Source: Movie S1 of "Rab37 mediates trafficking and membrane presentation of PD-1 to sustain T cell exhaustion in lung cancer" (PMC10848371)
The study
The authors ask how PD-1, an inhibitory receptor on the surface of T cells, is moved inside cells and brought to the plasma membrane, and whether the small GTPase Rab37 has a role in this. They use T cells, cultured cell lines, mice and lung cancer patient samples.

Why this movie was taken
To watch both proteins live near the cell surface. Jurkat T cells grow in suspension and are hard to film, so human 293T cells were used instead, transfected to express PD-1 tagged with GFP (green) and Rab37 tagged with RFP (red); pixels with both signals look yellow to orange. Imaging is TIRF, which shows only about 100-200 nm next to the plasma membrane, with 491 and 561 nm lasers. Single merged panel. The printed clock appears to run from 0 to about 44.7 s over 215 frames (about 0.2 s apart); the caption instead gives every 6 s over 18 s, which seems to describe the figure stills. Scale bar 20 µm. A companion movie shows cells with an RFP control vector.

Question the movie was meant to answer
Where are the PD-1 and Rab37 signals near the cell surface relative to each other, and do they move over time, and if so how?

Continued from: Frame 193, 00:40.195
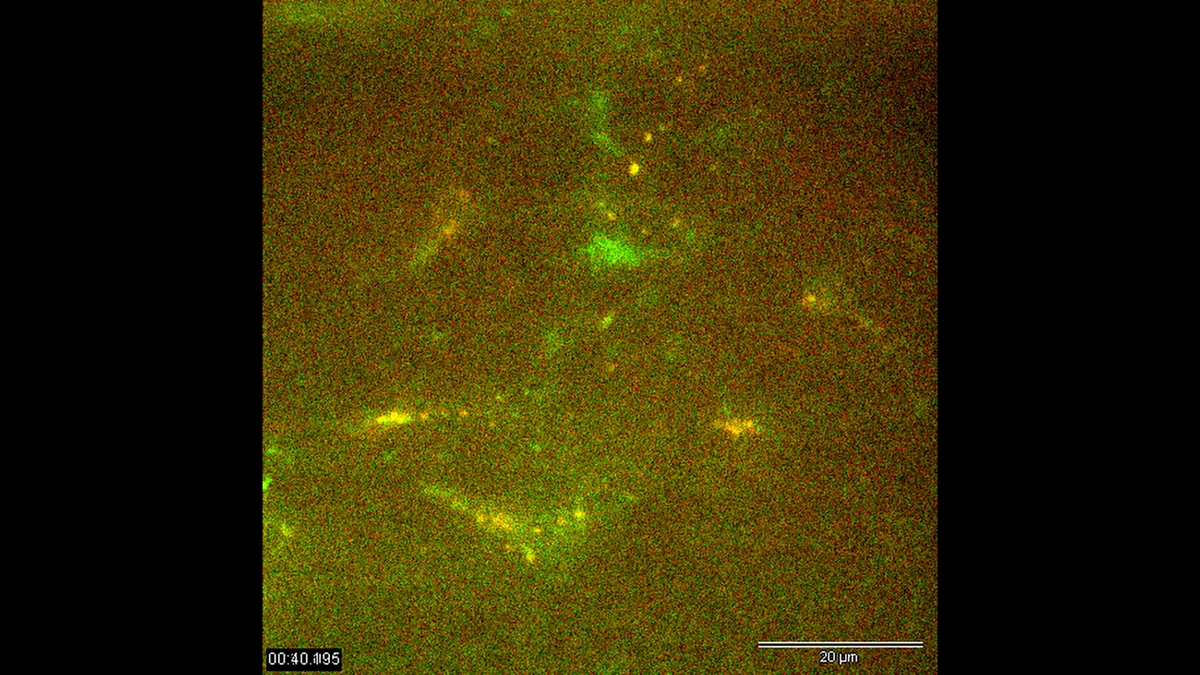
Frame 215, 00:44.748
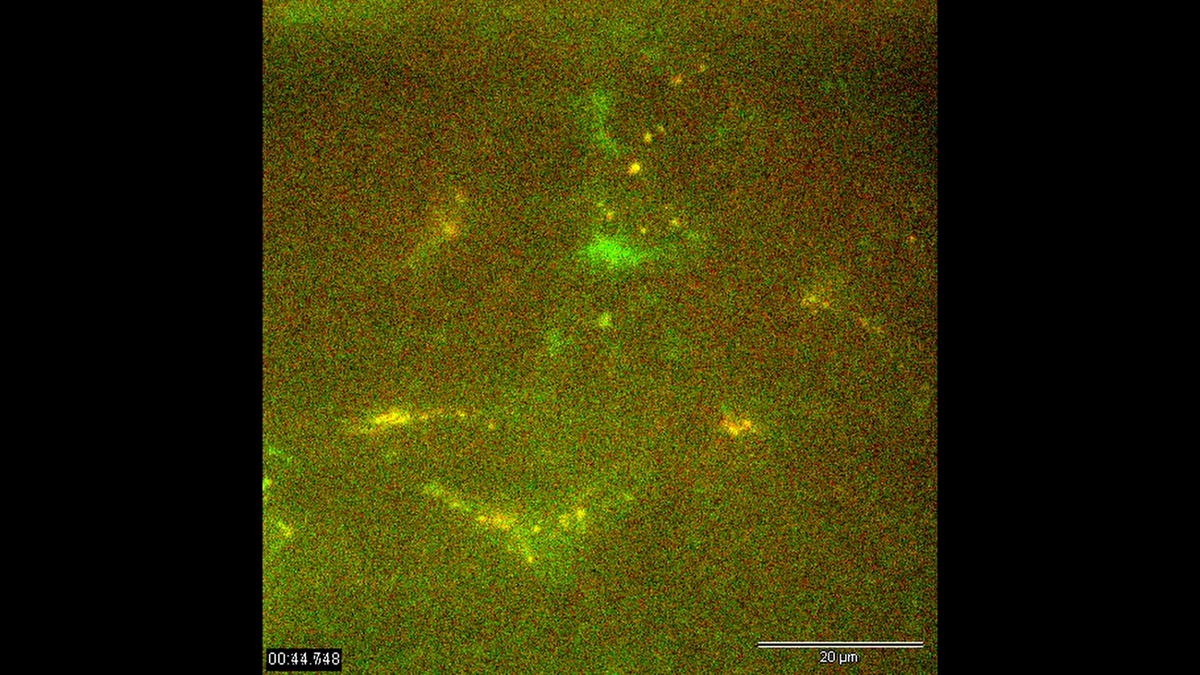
PD-1 carriers mostly stay parked, while the compartments that met between the clusters become more compact. Their elongated shape shortens from about 42.4 s to one rounded, PD-1-rich spot that persists to the end. Stable union over roughly 27 s fits fusion or firm tethering, but rotation or a tilt in depth could also shorten it.

Of the small PD-1-rich puncta near the elongated group and the lower cluster, one disappears by about 44 s and another falls to less than half between about 42.7 and 44.5 s, probably moving deeper. Near the edge of the field, a small punctum with both signals, leaning toward Rab37, is evident from about 43 s, with no clear approach path. The small double-positive group draws in by about a micrometre as its third member becomes indistinct, so that member was only briefly resolved. The hazy PD-1 patch beside the upper group persists with little Rab37.

Overall, PD-1 and Rab37 signals overlap on many compartments, and a minority travel together, intermittently and in both directions. Some PD-1 moves without detectable Rab37. Joint travel supports shared carriers, but static overlap does so only weakly, because RFP-channel signal also marks many PD-1 puncta with the control vector, and nothing here shows delivery to the surface or that Rab37 drives it.

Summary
293T cells carry PD-1 in membrane carriers and larger compartments near the plasma membrane, and many of these also carry Rab37 signal. Rab GTPases generally help such carriers to move, tether and fuse. Most PD-1 compartments, including the elongated group and the lower clusters, stayed anchored for all 44.7 s, probably docked or held in cortex. A minority moved intermittently. One small double-positive punctum between the clusters glided about 2.5 µm by 4.6 s and faded. Another carrier brightened, covered about 2.5 µm between 7 and 12 s with a pause, dimmed and was lost abruptly between 13.6 and 13.8 s. A third, beside the elongated group, moved outward from 9 s, turned round at about 13 s and came back in short runs until 25 s. Between the clusters, a double-positive punctum appeared at about 12.3 s, met a PD-1-rich compartment by 17.4 s and stayed with it, becoming compact by 44.7 s. Other puncta appeared, vanished or reappeared in place, probably by changing depth. A hazy PD-1 patch beside the upper group grew steadily from the first seconds to about 32 s and then held.

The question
The movie answers this partly. PD-1 and Rab37 signals share many puncta and clusters near the surface, from 0 s to 44.7 s, but some PD-1 compartments show little Rab37. Most shared compartments barely move. The best evidence for a shared carrier is joint travel: the stop-and-go run from 7 to 12 s, the outward and return runs beside the elongated group, and, between 29.7 and 33 s, one double-positive member sliding around its neighbour. Overlap by itself is weaker evidence than it looks. In the companion TIRF movie with the RFP control vector, about 54 to 61% of PD-1 puncta also show signal in the RFP channel, against about 58 to 72% here, and PD-1 puncta show it in the confocal control too. GFP bleed-through is not the main cause here, because the strand-like PD-1 patch shows almost none; autofluorescent lysosomes or RFP caught in endosomes might be. Each condition is one field with its own display scaling, so the percentages cannot rank them. No fusion event or PD-1 halo is resolved, so delivery to the surface is not shown, nor is a role for Rab37 in movement. The control also has few moving puncta, so the movies do not show that Rab37 increases movement.

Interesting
First, the PD-1 patch beside the upper group roughly triples in area, from about 9 to 28 µm², and more than doubles in brightness by about 32 s with little Rab37, while the strand-like PD-1 patch above it stays level. PD-1 may be accumulating in the surface membrane there, or that membrane or ER may have come closer to the glass. I am confident of the growth, not the cause. pHluorin-tagged PD-1 with an inert membrane marker would separate these.

Second, carriers pause, and the one beside the elongated group reversed at about 13 s. Opposing motors or track switching could explain this. My confidence is fairly high for stop-and-go and moderate for reversal, because its position can be followed throughout but close neighbours could swap identity. Microtubule labelling and nocodazole would test it.

Third, the compartments that met by 17.4 s stayed together for about 27 s and shifted as one, suggesting fusion between endosomes or firm tethering. My confidence in lasting contact is fairly high, in fusion low. Content mixing with photoactivated PD-1, or super-resolution imaging, would tell.

